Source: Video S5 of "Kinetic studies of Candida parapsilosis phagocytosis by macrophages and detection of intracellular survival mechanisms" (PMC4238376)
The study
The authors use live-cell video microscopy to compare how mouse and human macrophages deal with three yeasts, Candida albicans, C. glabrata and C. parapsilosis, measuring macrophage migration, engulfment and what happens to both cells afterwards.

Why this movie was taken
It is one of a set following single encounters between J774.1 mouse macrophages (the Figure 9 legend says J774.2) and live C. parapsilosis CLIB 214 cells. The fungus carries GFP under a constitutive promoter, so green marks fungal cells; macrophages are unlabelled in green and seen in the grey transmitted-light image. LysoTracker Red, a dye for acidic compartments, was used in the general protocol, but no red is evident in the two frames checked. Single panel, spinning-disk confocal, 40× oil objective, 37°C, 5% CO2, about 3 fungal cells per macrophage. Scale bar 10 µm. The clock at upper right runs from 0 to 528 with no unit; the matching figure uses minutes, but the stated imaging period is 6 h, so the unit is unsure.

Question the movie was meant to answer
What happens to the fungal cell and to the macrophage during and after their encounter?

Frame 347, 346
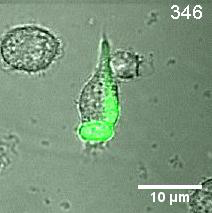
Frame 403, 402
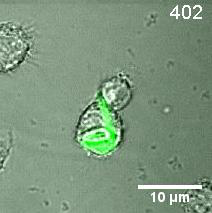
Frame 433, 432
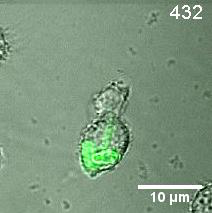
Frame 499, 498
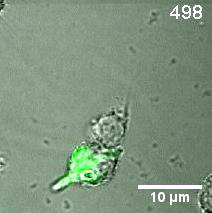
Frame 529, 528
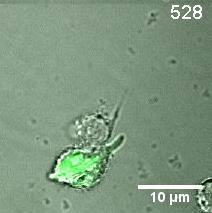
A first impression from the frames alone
A linked fungal filament appears to shuttle back and forth through the macrophage. Seen: rear and front tubes alternate. The rear tube is long at frames 483, 513 and 529, and the front tube at 498. The earlier notes put tip separation near 12-13 µm throughout and record both tips jumping about 3 µm forward within one frame step (517-518), while the oval cells hardly move. Inference: this looks like one semi-rigid filament driven through the host, not two tubes growing and shrinking, because a walled tube should not shorten by several µm. Host cortical or actomyosin contraction is the likely motor. Repeated axial shuttling differs from simple folding or piercing, and a sudden jump suggests release of stored tension or a failed attachment.

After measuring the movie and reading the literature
Fungal rod slides back and forth through macrophage
In the one macrophage filmed here, a fungal filament longer than the shrunken cell shifts along its own axis several times, poking out first at one side and then at the other while its length stays nearly constant; what drives it was not tested.

First, the limits: this is one cell and one filament, and the cause of the movement was not and cannot be tested here. There is no actin or membrane marker, no inhibitor, no wall stain and no z-stack.

A yeast taken up early grows a long pseudohypha inside a J774 macrophage. From about frame 354 to 420 the host rounds up and the mother cell swings against the filament, the folding that the authors mention. The rod then outspans the host, and from about frame 460 its ends project from opposite sides.

The ends take turns: rear tube long at 483, 501, 506-517 and 526, front tube long at 476-477, 498-500 and 518-521. With both tips marked by hand in 65 frames, 60 single-frame steps correlate along the axis (r=0.91, slope 0.99). In the 12 largest steps both tips move the same way 12 times, and match within 0.5 µm 8 times. Since a moving cell would carry both tips, I subtracted lower-body movement in six events: both tips still move the same way by 0.9-1.8 µm in 6 of 6. Tip separation is nearly constant (13.1±0.25 µm in frames 501-529; at least 1.29 µm SD after shuffling). Dust is steady and no frames repeat. One linked rod shifting along its axis fits best.

Against this: four of the 12 large steps mismatch by 0.67-0.82 µm, probably tilt. A threshold detector gives only r=0.52 over all frames, because it often finds the neighbour cell; r=0.81 comes from frames selected to agree with my marks. Exposed lengths anticorrelate weakly (-0.44) with a measure that misses visible tubes. The marks were not blind. The host moves with the rod (r=0.67), so part of the exchange is the cell re-covering it.

The host is drawn into a cone before the front tube appears in 3 of 4 exposures, with the fourth unclear, yet at frame 500 the tube is bare before it returns. Cortical tension is therefore a plausible inference, not a finding; elastic recoil of the folded joint is a live rival.

No repeat was found in 5 of 5 movies opened, none of which has the same geometry. The paper prints one late frame with the tube out (Fig. 9D) and describes failed folding and rupture, not reversals. The nearest paper opened shows macrophages bending C. albicans hyphae with actin and myosin II. What remains new is the repeated axial shift, in one cell.

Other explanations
1. Two separate tubes (about 5%). Two tubes carried in one moving cell would also give correlated tips, so r=0.91 alone does not exclude this; the 6 of 6 host-subtracted events, alternating exposure, and micron-scale shortening of a walled tube in one frame speak against it. Not excluded by a wall stain.
2. Tilt in and out of plane as the main cause (about 10%). Tubes do leave focus and change angle (518, 526, 528), and the 4 mismatched steps are probably tilt. But tilt about a fixed pivot would not move both tips 2.5-2.8 µm the same way with separation 13.35->13.05. No z-stack.
3. Host moves along a stationary rod: not the sole cause, since the tips move against steady dust; a real contributor (r=0.67).
4. Stage jump, repeated or spliced frames: excluded by checks.
5. Elastic energy in the folded mother-filament joint instead of host contraction (about 25% as the main force): folding seen at 354-420; not separable here.
6. Flow or a push by the neighbour cell (about 5%): the neighbour moves at most about 5 px in these steps.

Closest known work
Nearest, opened in passages: PMC8053999, Immune cells fold and damage fungal hyphae. Same: macrophages including J774.1 apply force to long Candida filaments; folding needs actin and myosin II. Differs: C. albicans, bending rather than axial movement. What is left as new is only the repeated axial displacement with reversals of a spanning C. parapsilosis rod, in 1 cell. Its movies S1-S6 were not viewed and might show it.
PMC10581180 (passages opened): F-actin contractile rings with Cx43 and Arp2 at hyphal phagosomes and folding sites; no shuttling under the terms searched.
PMC5897098 (passages opened): actin cuffs on partly engulfed C. albicans hyphae, stable for at least 90 min without contracting; differs by being stable.
PMC4602145 (passages opened): same group and protocol on CLIB 214; no folding or shuttling found.
PMC11410268 and PMC11482207: search openings only, not opened.

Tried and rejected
Fixed-axis kymograph: both excursions visible but blurred by rotation. Automatic tips on all frames: r=0.52, rear detection goes to the neighbour in 20 of 53 frames; only a selected 33 frames are usable. Automatic exposed length: misses front tubes that are plain by eye at 498 and 518, so its r=-0.44 is not good evidence either way. Template tracking of the oval: unreliable in some pairs, e.g. 525-526 score 0.53 with an implausible shift. Not done: blind or repeated marking, and host-subtracted correlation over the full series. Literature: five queries, so absence in print is weakly tested.

